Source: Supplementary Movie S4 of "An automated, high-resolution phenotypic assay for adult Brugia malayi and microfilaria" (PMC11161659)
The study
The authors wrote a MATLAB program, BrugiaTracker, to measure how the parasitic nematode Brugia malayi moves in vitro. Adult worms were filmed with and without anthelmintic drugs; the worms the paper calls microfilariae (mf) were filmed only without drug, one at a time.

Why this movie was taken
It is one of five example outputs of the mf tracking (S1 to S5). A single worm, released from the excised head of an infected Aedes aegypti mosquito, lies on a glass slide coated with agarose gel film. There is no fluorescent marker; the overlays are drawn by the software. Green-cyan outline: detected worm boundary. Yellow-orange line: midline skeleton, built from 74 key points. Blue circle: head. Red circle: tail. Single panel, 640 by 480 pixels. No clock or scale bar is visible in the frames supplied, and the frame interval for mf movies is not clearly stated. Many frames of the file are repeats.

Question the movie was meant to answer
How do the body shape and the positions of head and tail change over time in an untreated worm, and how well do the drawn outline, midline and end markers follow it?

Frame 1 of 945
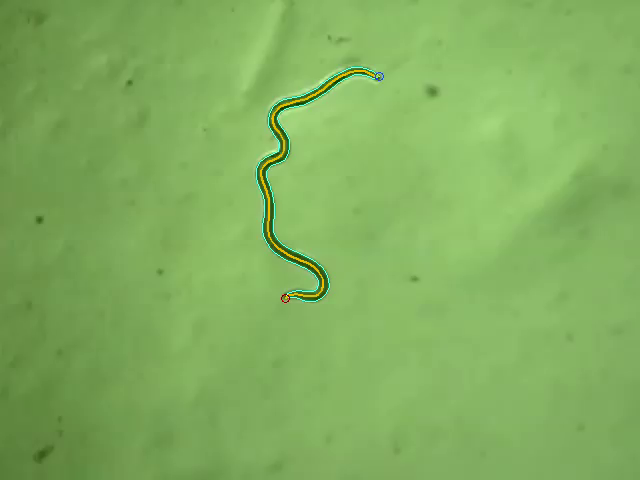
The system is a single *Brugia malayi* worm, whose body wall works as a muscular tube around pressurised fluid. From work on other nematodes, the muscles run lengthwise only. Cholinergic motor neurons contract one side while GABAergic neurons relax the opposite side, and the pressurised body and elastic cuticle turn that shortening into a bend. Bends passed along the body can drive crawling if the surface resists sideways slip. The paper calls this worm a microfilaria, but parasites leaving a mosquito's head are usually infective third-stage larvae, so it is probably an L3, the stage that enters human skin. The movie will test how an undrugged worm changes posture and whether the tracker follows it.

The worm now holds an extended, uncrossed posture with bends alternating from side to side: tight, closely spaced ones in the anterior half, a straighter midbody, and a deep hook before the tail. This uneven pattern suggests different contraction along the body, though friction with the agarose could hold old bends, and one frame cannot show movement. The outline fits the body closely and the midline reaches both tapered ends. The head and tail labels are the software's assignment, since no internal anatomy is resolved to confirm them.

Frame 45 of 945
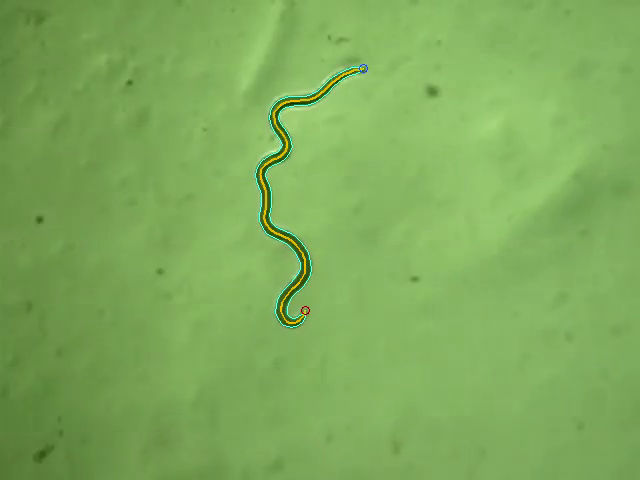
The worm is actively reshaping itself, and its bends travel from the labelled tail toward the labelled head. The tail tip uncurls from its first hook, then sweeps round into a new bend of opposite sense. The older posterior bend moves forward along the body, the nearly straight midbody gains a shallow curve, and the terminal curl at the head flattens out. Probably, contraction on alternating sides is starting near the tail and being passed forward.

In other nematodes, such tail-to-head waves drive backward crawling. That fits here: the head withdraws along its own path while the tight anterior bends stay almost fixed on the gel, so the body seems to slide through them. This supports frictional grip there, whereas the posterior bends shift sideways, suggesting slip or free swinging. If the software has swapped the ends, the same motion would be forward crawling. The outline and midline follow the changing hook without a break.

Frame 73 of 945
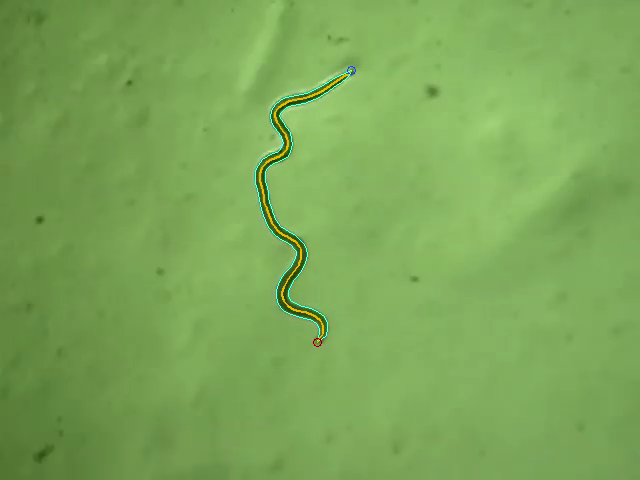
The worm keeps sending bends from the labelled tail toward the head and is still backing up. The tail hook opens, the tip straightens and swings outward, and a new bend of opposite sense forms there, while the two bends ahead of it shift headward. This second reversal returns the tail to roughly the sense of its first hook, so it suggests repeated side-to-side alternation. Probably, muscle on one side of the tail relaxes as the other contracts, but a motor rhythm cannot be timed from a file with repeated frames.

The head again withdraws along its own line while the tight anterior bends hold their place on the gel, and the tail reaches new ground. Posterior bends slide headward over the gel, so part of each wave is probably lost to slip. In the midbody, the shallow curve seen earlier fades into one long arc, suggesting that not every bend passes forward at full strength. The outline and midline follow the reversal without losing either end.

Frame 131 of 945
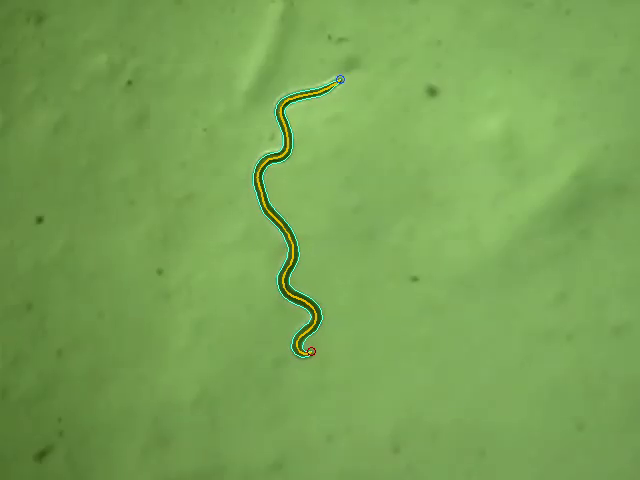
The worm makes one more full switch of tail bending and backs up slowly, with one brief slip the other way. The tail first curls further toward the side it was already bending to and extends onto new ground. Midway, the posterior bends run a little tailward along the body, the rear body slides headward by over half a body width, and head withdrawal stalls. The tip then swings round into an opposite hook. The finished tail bend stays behind that hook as the next bend headward, so the posterior body now carries an extra bend. This supports alternating contraction that starts at the tail and is mostly passed forward.

The head withdraws by about one and a third body widths. The central bend keeps its place on the gel while the body slides backward through it, which suggests that grip extends beyond the tight anterior bends. The two bends nearer the tail drift headward, mostly before the tip reverses, so some slip persists. The foremost bend opens as the narrowing head end draws into it, probably through weaker local contraction or passive recoil. The midline and end markers follow the new hook without swapping.

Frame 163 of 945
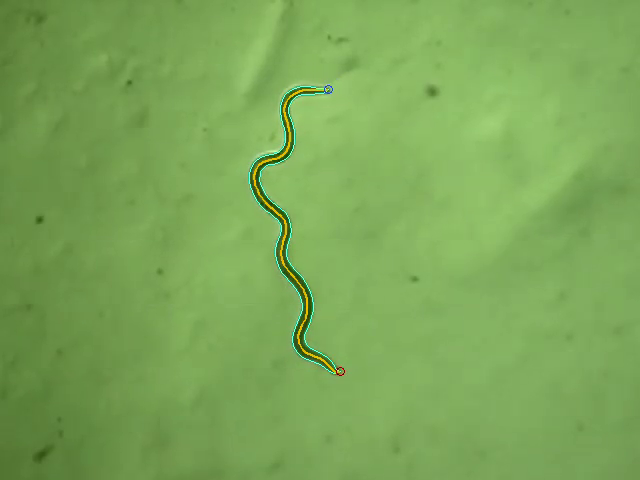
The worm is still sending bends toward the labelled head and backing up, but its tail now gains more ground than its head gives up. The tail hook opens and the tip reaches outward by about three body widths, while the head withdraws by little more than one. Part of the tail's advance is therefore uncurling of the posterior body rather than transport of the whole worm. The tip begins to curl the opposite way, then swings back out and straightens before a full hook forms. Probably, the next switch in muscle contraction starts early, although elastic recoil could also straighten it.

The two midbody bends shift headward by about two body widths and crowd toward the anterior bends, which move much less, so the long midbody arc shortens. The grip inferred earlier at the central bend was therefore temporary, and some of the wave now slips over the gel. The bend nearest the tail holds its place better while the body straightens behind it, so it may now be an anchor. The midline and end markers follow the brief tail curl.

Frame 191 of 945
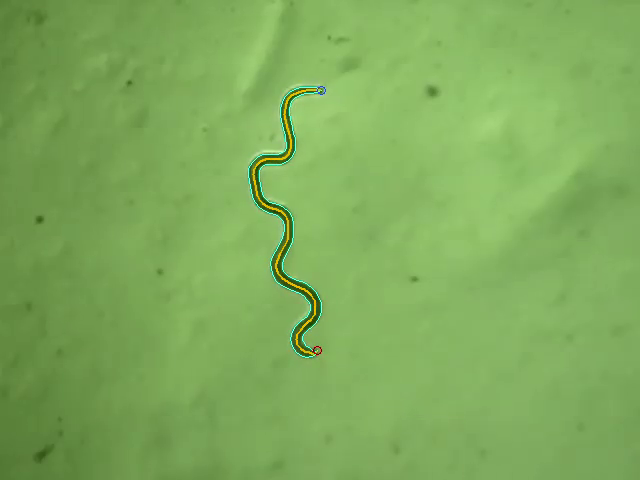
The worm stops gaining ground backward, and its rear half briefly runs the other way: the posterior bends deepen and shift tailward along the body, and the rear body slides headward through them by about one and a half body widths. The labelled tail pulls back by about two widths, fast at first and then almost stopping, as its tip curls in the same sense as the bend beside it. The tentative opposite tail bend therefore never developed, and no new one forms. The head still withdraws by about half a width, so the two ends draw toward each other and the worm folds up.

The bend nearest the tail keeps its place on the gel, supporting its role as an anchor, while the bends ahead of it swing outward. One midbody bend shifts tailward by about a body width, partly undoing the earlier crowding. In *C. elegans*, forward crawling passes bends from head to tail (PMC5780044), so the rear motor circuit may have switched direction for a moment while the front kept reversing. Stronger contraction at each bend, or gel resistance as the ends are drawn in, could also fold the body. The still-retreating head shows no forward crawling yet. The midline follows the tightening curves.

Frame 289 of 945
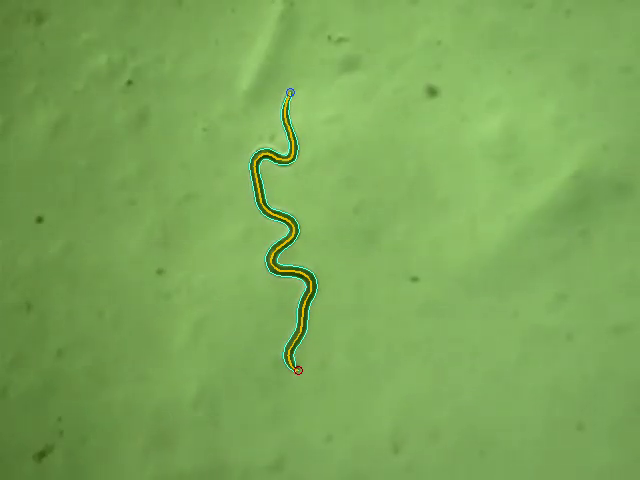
The worm resumes backing up after a halting start: its head withdraws by nearly three body widths, in slow steps, and its tail gains about two. The tail first uncurls and pushes out, but then retreats again. During this second retreat, the posterior bends run tailward along the body and the rear body slides headward by nearly one and a half widths, while the head only stalls. Headward bend travel then returns, so the brief change of direction again did not become forward crawling. The tail swings across into an opposite hook, then straightens and begins to curl back toward its first side, so muscle on the two sides probably takes turns contracting again.

These tail bends do not travel on at full strength. They flatten, leaving the posterior body fairly straight, while the bend ahead of it shifts headward by about two body widths. The next two bends tighten and crowd together, and an anterior bend folds more deeply. Some length drawn back from the head is therefore probably stored in these folds. The terminal head curl opens as the head slides back through it. The midline and markers follow the full tail swing without swapping ends.

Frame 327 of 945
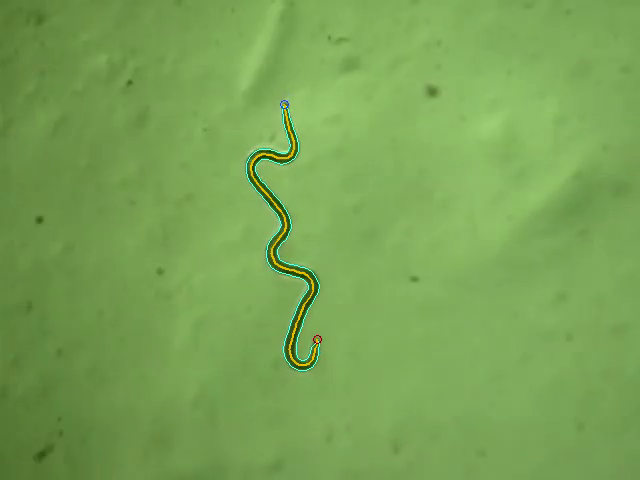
The worm completes the tail bend it had just begun and keeps backing up, this time using length it had stored in its midbody folds. The tail curls steadily into a deep hook, so muscle on its inner side is probably contracting more strongly while the opposite side relaxes. The tip now points headward, yet this is not forward crawling: the bottom of the hook and the bend ahead of it hold their places while more body slides backward round the curve. The tail tip's displacement alone would give the wrong direction here.

The head withdraws by only a little over one body width, less than the length fed into the hook. The two crowded midbody bends open and flatten, which supports the earlier idea of stored length and probably supplies the rest, through muscle relaxation or elastic recoil. The anterior bends shift little, consistent with continued grip. The midline follows the hook without cutting across it.

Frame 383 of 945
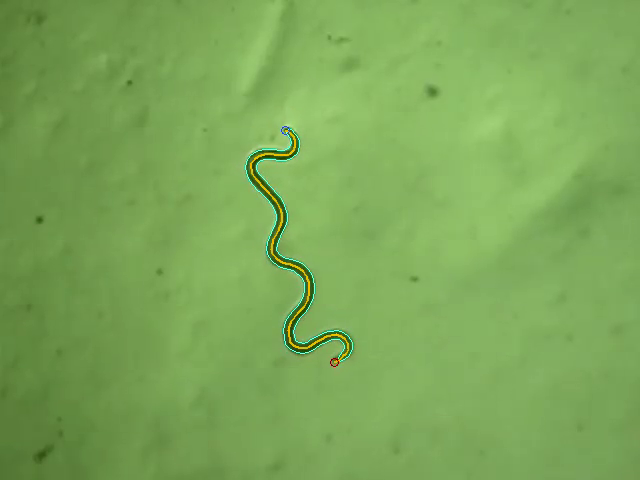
The worm turns its deep tail hook into a travelling bend and starts the next one behind it, while backing up steadily. The hook opens, and the tip swings outward and briefly curls the opposite way. It then straightens before curling again into a full opposite hook. The false start resembles the earlier tentative switch, but this one is completed, so muscle contraction probably hands over between sides in a stutter, with elastic recoil possibly straightening the tip between attempts.

The head withdraws by a little over two body widths without pausing during the tail's hesitation, so backward transport does not depend on each tail swing alone. The former hook shifts headward by about one and a half widths, consistent with some slip, while the bend ahead of it and the anterior bends largely hold their places. The midbody bends continue to open, probably supplying more stored length. The head end becomes curved as it draws into the foremost bend, which fits following its own track, though local contraction could contribute. The midline follows both tail curls.

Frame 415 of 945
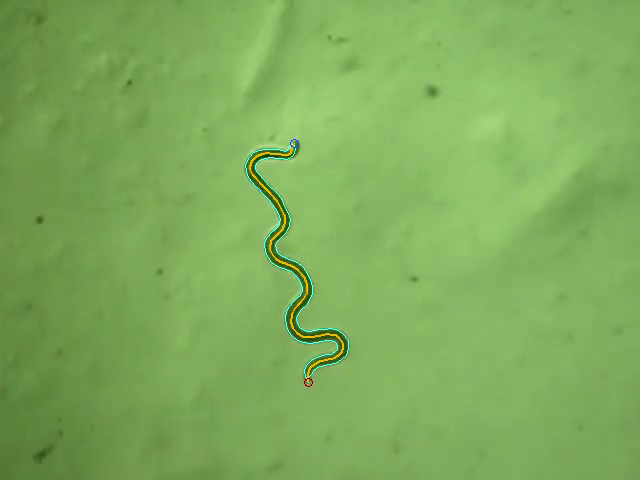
The worm completes another tail alternation and keeps backing up. The hook formed last time first tightens slightly. The tail then pushes backward round it, while the hook's bend shifts by only about half a body width, so this bend probably works as a grip. As the narrow tail emerges, its tip turns smoothly into a bend of opposite sense and reaches new ground. This switch shows no false start, so the earlier stutter is not part of every handover between the two sides' muscles.

The next bend headward drifts forward by about one and a half body widths, so grip still varies along the body. The head withdraws by a little over one and a half widths, and its terminal curl is almost used up as the tip follows the body's track. The midbody bends sharpen slightly instead of opening further, perhaps storing length again, though stronger local contraction could do the same. The midline follows the tail switch, but the final outline leaves part of the dark head end outside, so the head position is slightly less certain.

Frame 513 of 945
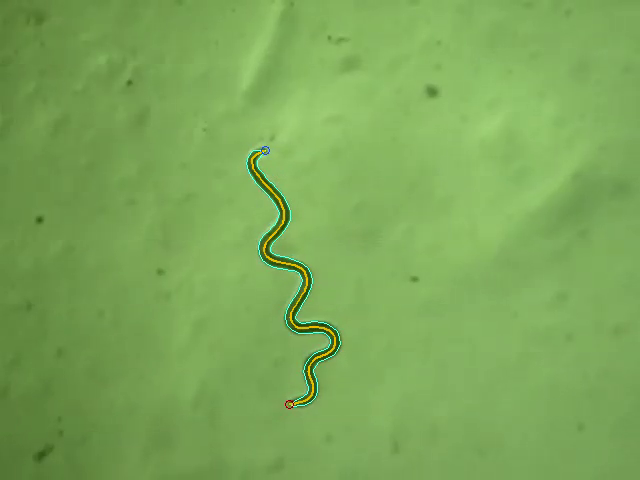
The worm now moves nearly as a whole: its head withdraws a little over three body widths along its own track, and its tail gains about two and a half. It uses up the terminal curl at the head while adding one bend at the tail. The tail first curls tighter, then straightens outward onto new ground and hooks the opposite way, as expected if muscle on the two sides keeps taking turns contracting.

The previous tail bend and the foremost bend almost hold their places while the body slides back through them, so both ends probably grip the gel. One midbody bend still drifts headward by about a body width and the next bulges outward, suggesting local slip or stronger contraction. At the end the new hook opens slightly, head withdrawal stops, and the posterior bends begin to run tailward along the body. The backward drive is therefore pausing, perhaps from muscle relaxation, lost grip or a change in motor output. The midline follows the tail switch, and the head end is fitted more closely again.

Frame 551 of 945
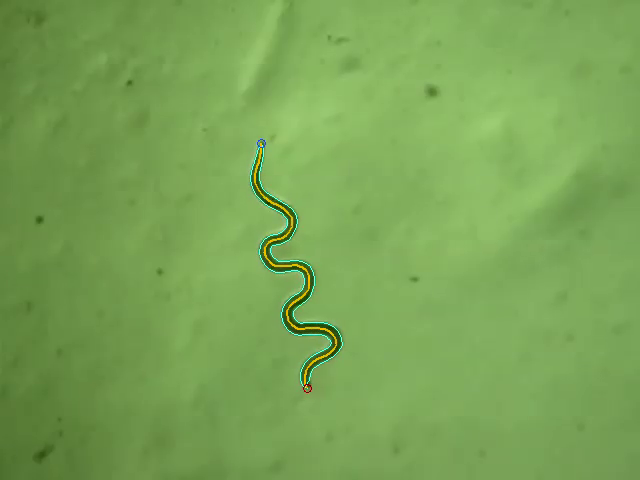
The worm stops backing up and its bends reverse their travel, running tailward along the whole body as they would under forward drive. In *C. elegans*, forward crawling passes bends from head to tail (PMC5780044). The rear body slides headward by about two and a half body widths and the midbody by nearly two, but the front by less than one. The head swings out of its terminal curl and ends just over half a width farther forward, after slipping back slightly from its farthest reach. The tail uncurls, flicks toward its other side and is quickly drawn headward by about one and a half widths, before its new curl partly relaxes.

The foremost bends shift tailward by about a body width, while the central and posterior bends hold their places on the gel, so the body slides forward through gripped curves. The anterior bends sharpen and probably take up the length that the head does not carry on. The motor circuit may therefore be switching toward forward drive, although stronger contraction at the anterior bends could also pull the rear in. The small head gain is partly uncurling, so sustained forward crawling is not established. The midline follows both ends without swapping them.

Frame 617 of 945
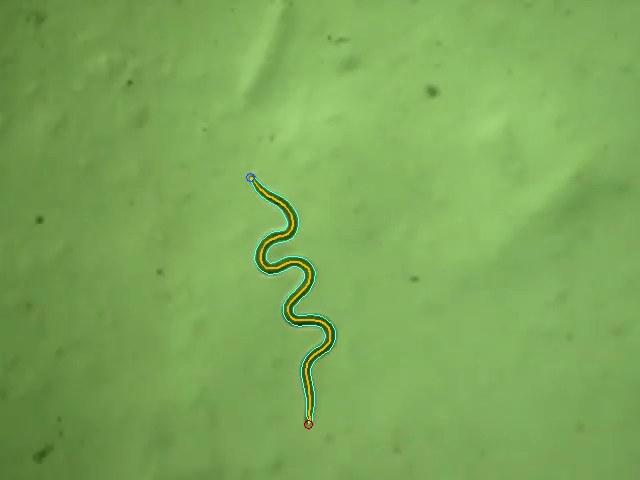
The worm draws its tail in a little further and then returns to backward crawling, so the reversed bend travel of the last note did not become sustained forward movement. The tail first swings across and headward by about two body widths and pauses there, while the posterior bends still run tailward along the body. Bend travel then turns headward again. The tail bends the opposite way and pushes steadily out by about five widths onto new ground. Probably, muscle contraction changes sides during the pause.

The head withdraws by about three widths, slowly during the tail's pause and faster as the tail extends. It follows its own track, using up most of its terminal curve. The foremost and central bends nearly hold their places while the body slides back through them, which supports grip there. The bend between the first two turns widens outward and slightly tailward, perhaps storing length or slipping, while the large posterior bend flattens a little and drifts headward. While the tail is drawn across, a dark bit beside its marker lies outside the outline, so the extreme tip was probably missed briefly.

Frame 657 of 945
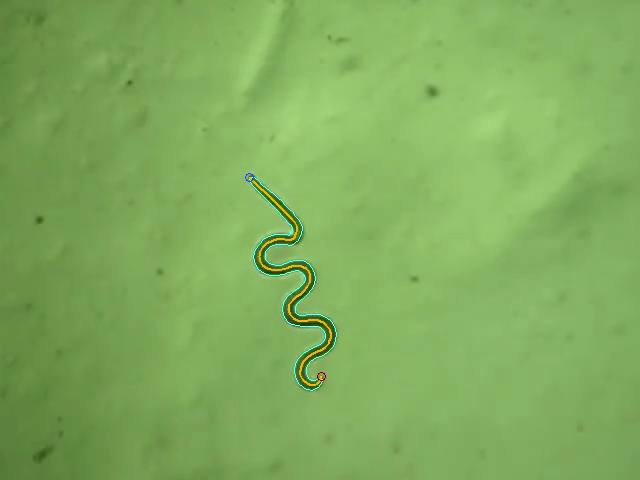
The worm stops backing up again and gathers its body in, mostly from the tail end. The tail tip moves headward by a little over four body widths, giving back most of the ground it had just gained. It is first drawn in fairly straight, then curls into a hook of the same sense as the bend beside it. The movement therefore combines real withdrawal with curling, probably as muscle on the hook's inner side contracts more strongly.

The head tip stays put, but the body behind it straightens and the foremost bend sharpens and shifts tailward by nearly one body width. The anterior loops probably take up length from the tail. The central and posterior bends hardly move on the gel, yet they run tailward along the body, because the middle and rear slide headward through them by a little over one width. As in the earlier gatherings, bend travel has thus turned to the direction expected of forward drive. Because the head does not advance, this is not forward crawling, and stronger anterior bending that pulls the rear in through gripped curves would look similar. The midline follows the new hook to its end.

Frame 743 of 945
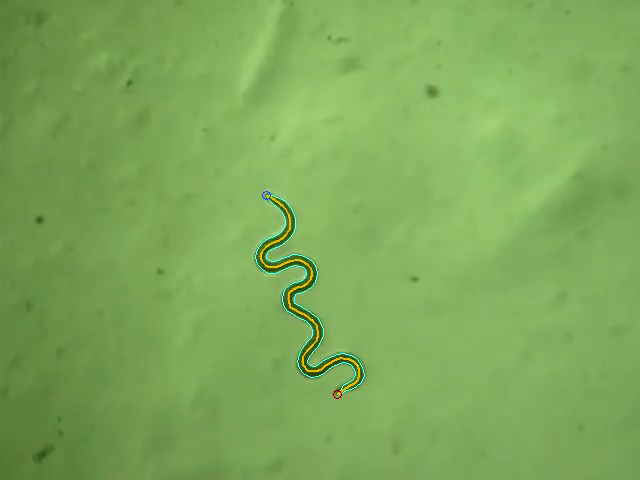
The worm again resumes backing up, so this gathering phase also gave no forward crawling. The tail hook first tightens until its tip nearly touches the body ahead. The tail then swings outward, turns its tip the opposite way and pushes onto fresh ground beside its earlier path, ending in a new opposite hook. Muscle contraction has probably switched sides, and the old hook stays ahead as another bend. As after the earlier gatherings, drawing in the tail is followed by a renewed push backward, perhaps a reset of backward drive.

The head withdraws by a little over two body widths, nearly pausing as the new hook forms and then speeding up. The second and third bends hold their places, suggesting grip, while the old hook drifts headward by about one width, suggesting slip. The large posterior bend flattens, probably releasing stored length into the tail. The foremost bend opens as the head draws toward it. The midline keeps the tail tip separate even at its tightest curl, although the outline briefly cuts inside one posterior bend.

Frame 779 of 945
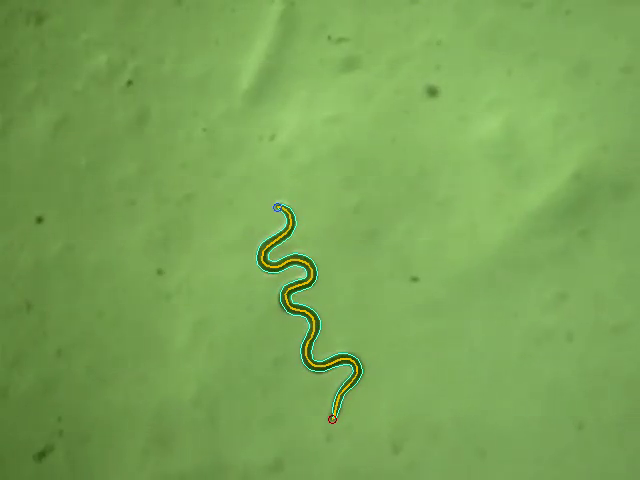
The worm keeps backing up, and its tail begins to change bending side but does not complete the switch. The tail hook opens and pushes its tip outward. The tip then curls weakly toward the opposite side, and finally swings back and straightens as it gains more ground. Its total gain is about two body widths, partly from uncurling. This resembles the earlier false starts: contraction on the new side may have faded before it could form a full bend, although elastic recoil could also straighten the tip.

The head withdraws by nearly one and a half widths, with a brief slowing while tail extension stalls. The three bends behind the foremost arc and the last one almost hold their places as body slides back through them, so both ends probably grip. The bends between drift headward by roughly half to one width, so slip persists there. The foremost arc shortens as the head draws into it. The midline follows the brief tail curl.

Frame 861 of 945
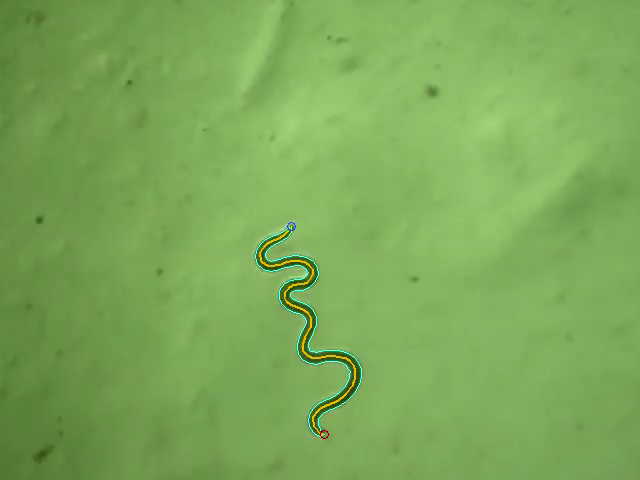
The worm completes the tail switch that had just failed, and it keeps backing up with one interruption. The tail first curls back toward its old side, then pushes out round the last bend and hooks the opposite way. The new hook then opens as the tip draws back by about one body width. At the same time the posterior bends run tailward along the body and the rear slides headward by about one width, so the loss is real retreat and more than uncurling. The hook then deepens again as headward bend travel resumes. Muscle contraction probably hands over to the new side but falters once before holding, although elastic recoil or brief loss of grip could also open the hook.

The head withdraws a little over two body widths, slowing while the tail retreats and speeding up as the hook re-forms, so the two ends seem loosely coupled. The bends behind the head hold their places and the terminal head curl is used up, consistent with anterior grip. The bend before the last drifts headward by nearly a width, suggesting slip, while the last bend widens almost in place and probably takes up some length. The midline follows both curls, although the outline may briefly miss the tail's extreme tip.

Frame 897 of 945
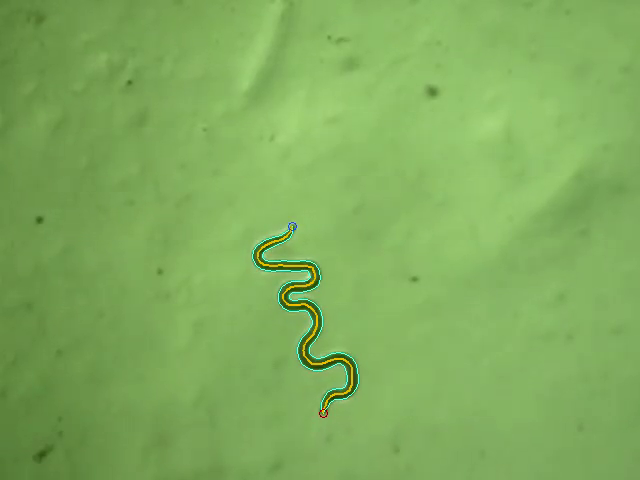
The worm stops backing up and gathers in its tail again, with its bends running tailward along the body as in earlier gatherings. The tail hook first uncurls and its tip swings toward the opposite side. The tail is then drawn headward by about two body widths, fastest midway, and curls weakly back toward its old hook. Muscle contraction on the new side probably faded before a full bend could form.

The rear body slides headward by about two and a half widths and the midbody by over one and a half, but the front by less than one. The head slips back by only about a quarter of a width, holds still, and returns to its starting place. The worm therefore compacts from the tail instead of travelling as a whole. The midbody bends take up the length: one bulges outward by about half a width, the next shifts slightly tailward, and the last large arc tightens, while the anterior bends sharpen nearly in place. Tailward bend travel is what forward drive would give, and the head's return fits it weakly. Stronger contraction in front, pulling the rear in through gripped bends, would also fit, so forward crawling is not established. The midline follows the changing tail throughout.

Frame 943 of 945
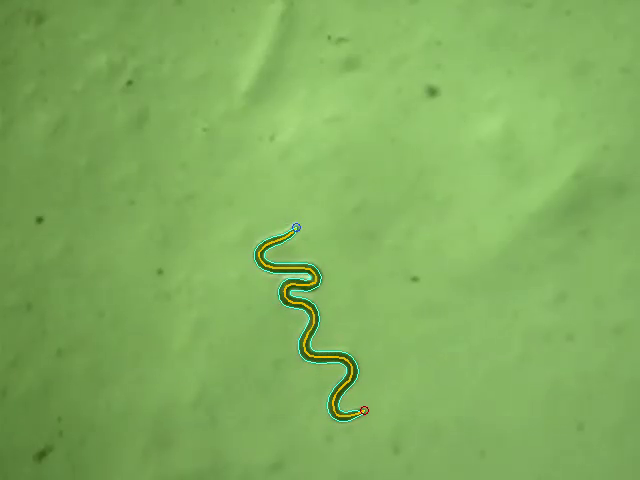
The worm nudges forward briefly, then switches its tail bend and returns to backing up. At first bends still run tailward along the body, and the head advances by about three quarters of a body width while the tail draws in slightly. The body between the first two bends arches and the second bend tightens. Tailward bend travel together with head advance supports a moment of forward drive, but stretching of the head end could add to the gain, and the head soon gives most of it back.

Next the tail pushes out and swings quickly into an opposite hook, so muscle contraction probably hands over sides fully this time, and bends travel headward again. That hook stays put while the tail slides round it by over a width, suggesting a new anchor. The last large bend drifts headward by about one width, while the first two bends hold, so grip again varies along the body. Thus this undrugged worm ends as it began, sending tail bends headward with interruptions, and the markers never swap ends.

